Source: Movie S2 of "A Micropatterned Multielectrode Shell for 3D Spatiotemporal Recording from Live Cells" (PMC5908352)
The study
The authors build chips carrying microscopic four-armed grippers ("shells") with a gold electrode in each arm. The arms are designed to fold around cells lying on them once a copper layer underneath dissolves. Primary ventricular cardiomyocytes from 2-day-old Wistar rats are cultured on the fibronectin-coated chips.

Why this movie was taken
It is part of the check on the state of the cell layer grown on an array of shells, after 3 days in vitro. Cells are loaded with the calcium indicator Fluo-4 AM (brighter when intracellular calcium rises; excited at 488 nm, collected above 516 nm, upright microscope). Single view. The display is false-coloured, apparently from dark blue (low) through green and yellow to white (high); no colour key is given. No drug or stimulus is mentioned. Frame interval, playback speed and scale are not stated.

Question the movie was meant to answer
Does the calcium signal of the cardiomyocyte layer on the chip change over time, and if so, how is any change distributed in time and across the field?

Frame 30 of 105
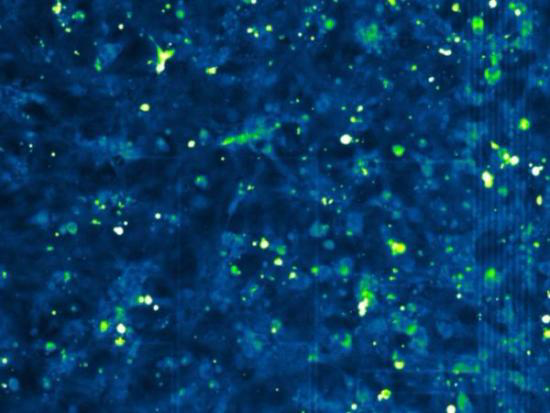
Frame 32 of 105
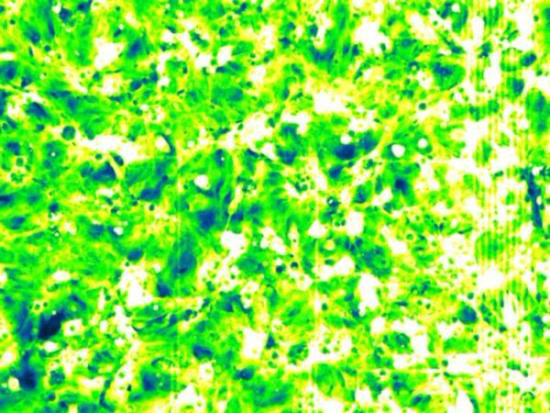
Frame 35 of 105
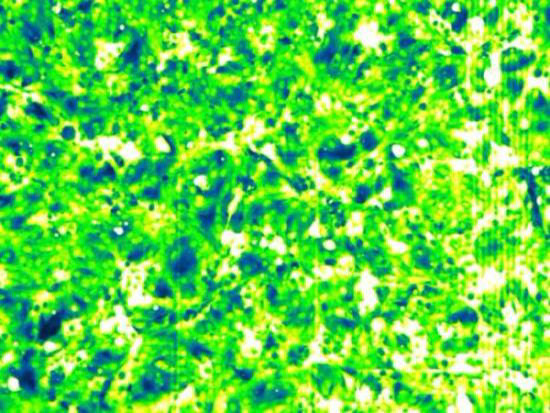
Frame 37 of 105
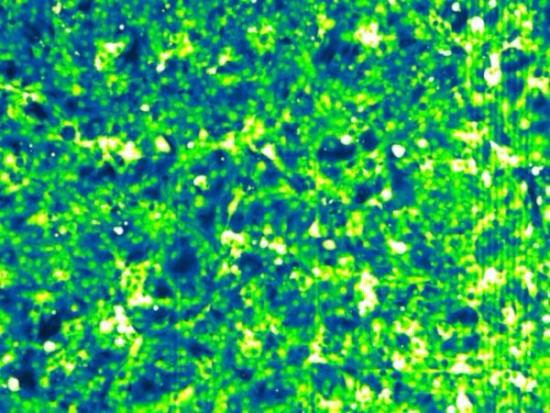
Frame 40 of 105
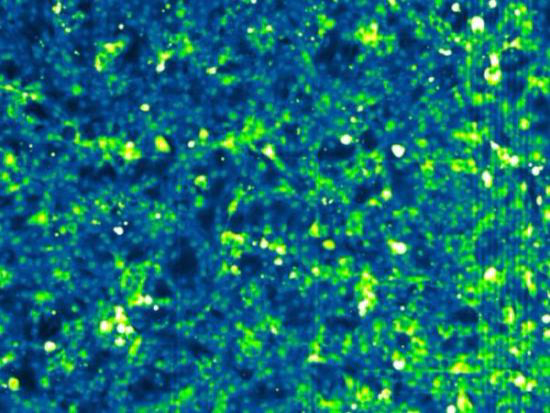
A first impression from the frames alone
One cell raises calcium two to three frames before both recorded sheet-wide beats. Seen: this cell begins to brighten at about frames 29 and 79, is at about two to three times its resting signal by frames 30 and 81, and the whole sheet jumps at 32 and 82. Between beats it is otherwise nearly quiet. Known: pacemaking cells can show rising calcium before the action potential, from subthreshold entry or local sarcoplasmic release. Inference: it may be a pacemaking cell, a cell receiving the pacemaker's slow depolarisation early, or a cell whose release recovers late and happens to fire just before the beat. Its calcium rises well before its neighbours move, so it does not simply lead a fast wave. With two beats and many independently active cells, coincidence remains possible.

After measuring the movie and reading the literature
One cell brightens just before both beats
In a sheet of rat heart cells, one small round cell lights up with calcium two to three frames before both recorded beats (2 of 2), but many cells flicker on their own here, and about one in twenty comparison windows gives a match as strong, so nothing shows that this cell starts the beat.

What could not be tested comes first. To call this cell a pacemaker one would need many beats, voltage, a known frame interval and silencing of the cell. The movie offers two beat onsets and none of the rest.

A sheet of newborn rat heart cells is coupled, so nearly all cells raise calcium together. A cell that rises earlier may help start the beat, or may be releasing calcium on its own.

The early cell is real. At x 306, y 117 it rises from frame 29 and from frame 79, before 2 of 2 beats, reaching about twice and three times rest while its surroundings stay flat. The risen area grows and the image does not shift. Two corrections: the sheet begins in frame 31, so the leads are two and three frames; and the cell has smaller events at frames 45, 57 and 101.

Its meaning is unsettled. Of 380 active sites, 202 show an event in the quiet periods. About 5% of control window pairs contain a shared rise this strong at some site; a count of large events gives 13%. Coincidence is thus uncommon but not excluded.

Does the sheet start around the cell? Beyond 20 pixels, no. In the nearest ring, 6-12 pixels, the first beat is relatively early: about 5% of random places match it. Blur cannot explain this, because the ring hardly changes when the cell alone is bright. The second beat shows no clear excess. The top of the image is slightly ahead in both beats, through camera readout or an entering wave.

Other results also go against plain coincidence. The pre-beat events are the cell's largest, and they follow the coming beat although the preceding intervals differ, about 36 and 50 frames by extrapolation. Two more sites, (501,190) and (106,30), have large events in the last five frames before both beats: 3 sites against 0.48 expected. With three-frame windows the general effect disappears.

The source paper calls the transients spontaneous and uniform; its Figures 2, 4 and 6 and the supplement pages for the movies show no single-cell calcium trace. The nearest opened work shows spontaneous waves in rat myocytes synchronising and triggering contraction under drugs. What remains is one undrugged example.

My judgement, an inference: one of many spontaneously active cells with two well-placed events, about 60%; a shared late rise in release, about 20%; pacemaking by this cell, about 8%.

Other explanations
1. A pool of cells whose release becomes likelier late in the interval, this cell one of them. About 20%. For: large events (at least 40 units) in the last five frames before both beats total 13 against 6.0 expected (p 0.008; 0.017 excluding frames 50-54); 3 cells do so before both beats against a control mean of 0.48 (P 0.023). Against: chosen after looking; the three-frame version gives 6 against 3.6 (p 0.21); lower amplitude thresholds give p 0.03-0.06 at five frames and 0.24-0.33 at three; two beats.
2. Pacemaking cell or its immediate neighbour. About 8%. For: 2 of 2 beats, growth before the sheet, near ring early at beat 1. Against: no lead beyond 20 px; near ring not clearly early at beat 2; the top of the image is ahead of the bottom in both beats (31/33: 0.086 to 0.063; 82/83: 0.91 to 0.81), which is camera readout or a wave from outside and not an origin at this cell; the field is part of a larger culture. The paper's 46-50 cm/s conduction would cross such a field in milliseconds (scale inferred), so a whole-frame lead is not ordinary propagation.
3. Passive early receipt of a slow depolarisation. About 5%. Against: other cells flat; no voltage signal. Not excluded.
4. Late store recovery timed from the last beat. About 4%. Against: about 34 and 48 frames, though the first relies on an unseen beat.
5. Artefact. About 3%. Against: flat ring, no shift, growth within one cell.

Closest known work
Nearest, opened: PMC6062622 (passages). In rat trabeculae with isoproterenol and caffeine, spontaneous calcium waves in some myocytes synchronise and can trigger a propagated contraction of the whole preparation. Same: release in single coupled rat myocytes before a tissue-wide event. Different: drug-provoked, trabeculae, many cells aligned. Left as new here: only an undrugged newborn-rat sheet example of one cell, before 2 of 2 beats, with no causal test.
PMC5612473 (opened, passages): local diastolic releases precede the action potential in single sinoatrial cells; nodal and subcellular.
PMC9780451 (opened, passages): numerical model of nodal communities whose local releases sum to start a beat; resembles rival 1.
PMC4452796 (opened, passages): Fluo-4 mapping of newborn rat monolayers, 1.3-2.8 activation sites per dish; no single-cell lead in passages read.
PMC8425478 (opened, passages): local releases and automaticity in stem-cell and newborn rat myocytes; no sheet imaging in passages read.
PMC6042741, PMC3584107 (opened, passages): calcium and beat rate; no pre-beat single cell in passages read.
Not opened, abstracts only: PMC3695077, PMC12221671.

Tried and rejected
- Drift and flicker: shifts 0-0.1 px, ring and median flat.
- 'Only this cell': rejected.
- 'Nearly quiet between beats': weakened.
- Blur as the reason for the early near ring: rejected by a check.
- Early sheet around the cell: absent beyond 20 px, borderline at 6-12 px in beat 1 (5.2% of random places), unremarkable in beat 2 (17-20% of random places, 12% of active sites).
- Fixed delay after the last beat: not fixed, about 34 and 48 frames.
- Event-rate rise before beats: depends on window (p 0.008-0.06 at five frames, 0.21-0.33 at three).
- Repetition elsewhere: no movie can test it.
- Detector limit: the onset detector skips frames near beats, so it missed the event at 45 and merges poorly near the sheet's decay.

